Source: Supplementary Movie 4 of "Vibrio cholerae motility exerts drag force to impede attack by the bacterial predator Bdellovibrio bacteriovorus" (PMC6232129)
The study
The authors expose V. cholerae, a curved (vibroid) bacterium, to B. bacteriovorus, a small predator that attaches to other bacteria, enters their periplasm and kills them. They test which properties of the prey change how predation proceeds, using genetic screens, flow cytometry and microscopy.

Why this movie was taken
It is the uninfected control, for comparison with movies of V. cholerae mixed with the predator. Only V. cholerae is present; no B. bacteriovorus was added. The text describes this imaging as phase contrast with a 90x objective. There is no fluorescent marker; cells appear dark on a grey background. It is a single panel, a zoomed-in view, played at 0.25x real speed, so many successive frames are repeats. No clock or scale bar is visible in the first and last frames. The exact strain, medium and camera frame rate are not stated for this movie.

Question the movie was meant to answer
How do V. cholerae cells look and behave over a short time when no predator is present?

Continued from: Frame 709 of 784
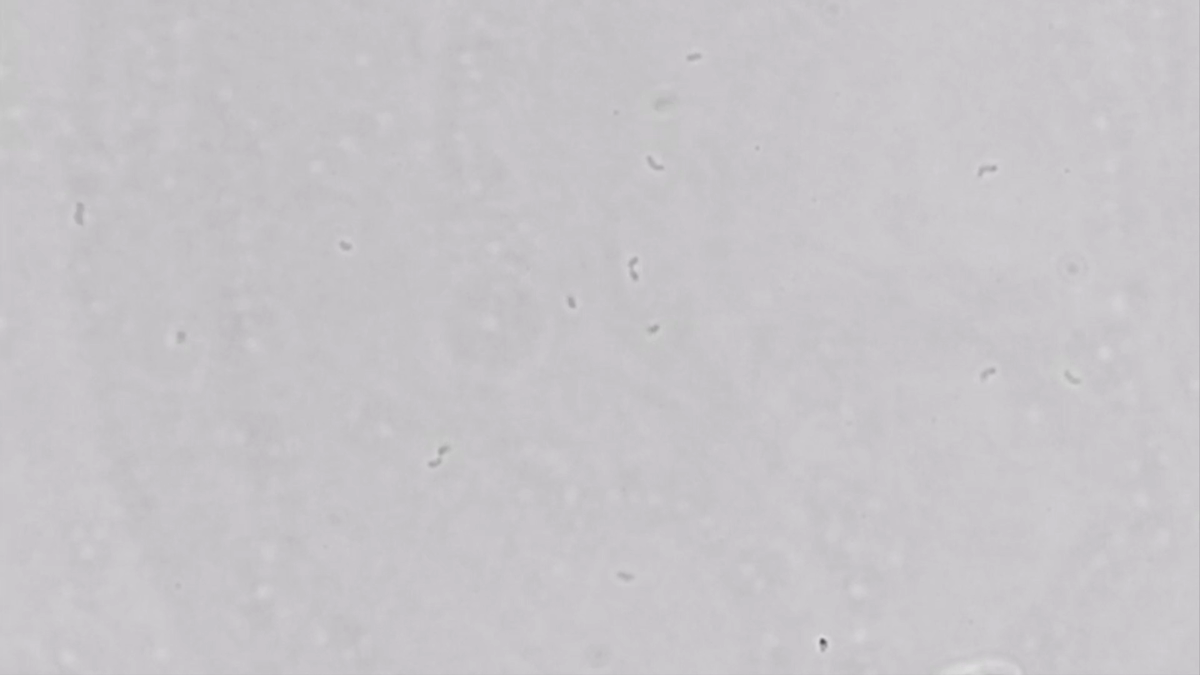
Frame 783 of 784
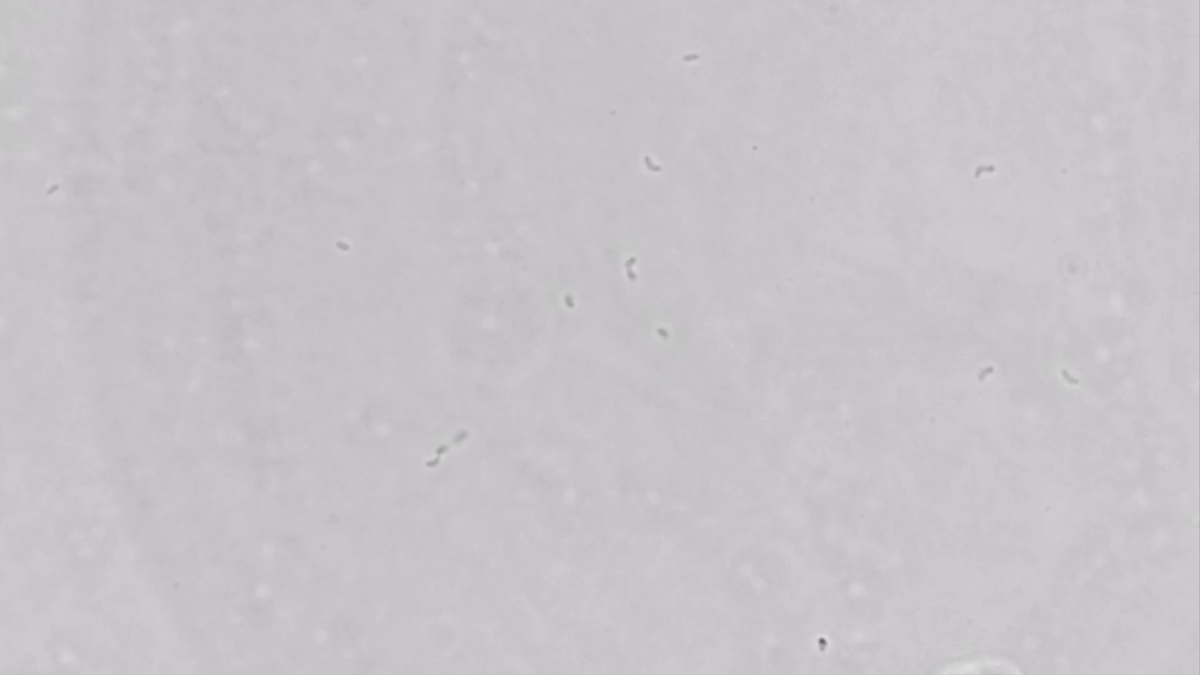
The comma swimmer now shows most clearly that close contact between healthy cells can pass without harm. It curves clockwise from leftward to upward to rightward, slips alongside the joined pair, then finishes just beyond the pair's upper end, fainter and almost in line with it. The apparent three-cell chain is therefore a chance alignment rather than growth or division, and the pair neither moves nor separates.

The cell that broke free earlier passes over the attached cell near the top as a spreading blur, without displacing it, and leaves the field beyond it. The growing blur shows it moving away from the focal plane, and its path no longer holds the clockwise arc, as expected away from the wall. The short and longer swimmers both curve clockwise and leave view on the left; a short rod later appears there and also curves clockwise, possibly the short swimmer returning.

The short cell below the bent one turns clockwise through more than half a turn around its hold, more slowly than in the last long stretch, so its motor probably still runs but less fast. No cell visibly rounds up or lyses: the predator-free baseline is intact cells that swim, tether, spin and sometimes detach.

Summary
*V. cholerae* cells live here in two interchangeable states, held at the glass or swimming by what is probably a single polar flagellum, too thin to see. Times are frame numbers because the frame rate is unstated. Most cells stay attached throughout, including commas, a bent cell and a joined pair that never separates. Two attached cells spin clockwise around nearly fixed points, as flagellar torque on a tethered body would cause. The short one makes about fourteen turns, slowing strongly at about 300–480 and again after 690. The long one makes about four and a half turns, stalling repeatedly in the same two poses (for example 59–75 and 365–381; 177–210 and 599–617), then lets go at about 677. Two other cells also come loose, a curved one at about 63–70 and a compact one at the field's edge at about 303.

Most free swimmers curve clockwise, with near-closed loops by 197, 481 and 595, probably because the nearby wall loads the counter-rotating body and flagellum unequally. One, partly out of focus, circles anticlockwise (about 60–140). Paths straighten when cells blur, probably farther from the glass (343–389, 575–605). Leftward arcs also tend to be faster and straighter in focus, so a slow current may contribute. One swimmer pauses around 321–337, then resumes.

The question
The movie answers clearly for a short time: without predator, *V. cholerae* cells look intact and dark, keep their rod, comma or bent shapes, and swim, attach, spin or detach. The cells that stay attached keep their area and darkness to within a few per cent from start to end. Frames 99–197 and 481–595 show swimming, and 677–709 shows release. No cell visibly rounds up or lyses. Cells that look compact or round, as at 321 and 495, later regain rod or comma outlines, so orientation or focus explains them. A close pass, as at 783, leaves both cells unharmed.

The answer is partial beyond that. About fifteen cells over a brief period cannot show growth, division or long-term survival, and predation effects need the infected movies.

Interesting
1. Nearly all swimmers and both spinning cells share one turning sense. In other work forward runs near the bottom glass curve to the right, backward runs are short (PMC8478464), and tethered cells can switch direction (PMC8282333). Motors here may be biased toward one direction for long periods. Moderately sure of the pattern, less of the cause: one swimmer turns the other way, and fast reversals could be missed. Test with high-speed imaging of labelled flagella, known viewing side, and a chemotaxis mutant locked in one direction.

2. The long tethered cell stalls in two fixed poses and detaches from one of them. Its body may meet the glass or the limit of its tether there, so that motor torque strains the link until it yields. Sure of the poses and release, unsure of the link. Test by measuring stalls and dwell times in MSHA-pilus and motor mutants with labelled pili. Adding predator would show whether attached or swimming cells are caught more often.

3. A swimmer's bend changes sides within a few frames (315–381), too fast for wall growth. A rigid curved body is probably rolling, which could affect drag and track curvature. Fairly sure of rolling, speculative on function. Test by three-dimensional tracking of curved cells and straight *crvA* mutants.

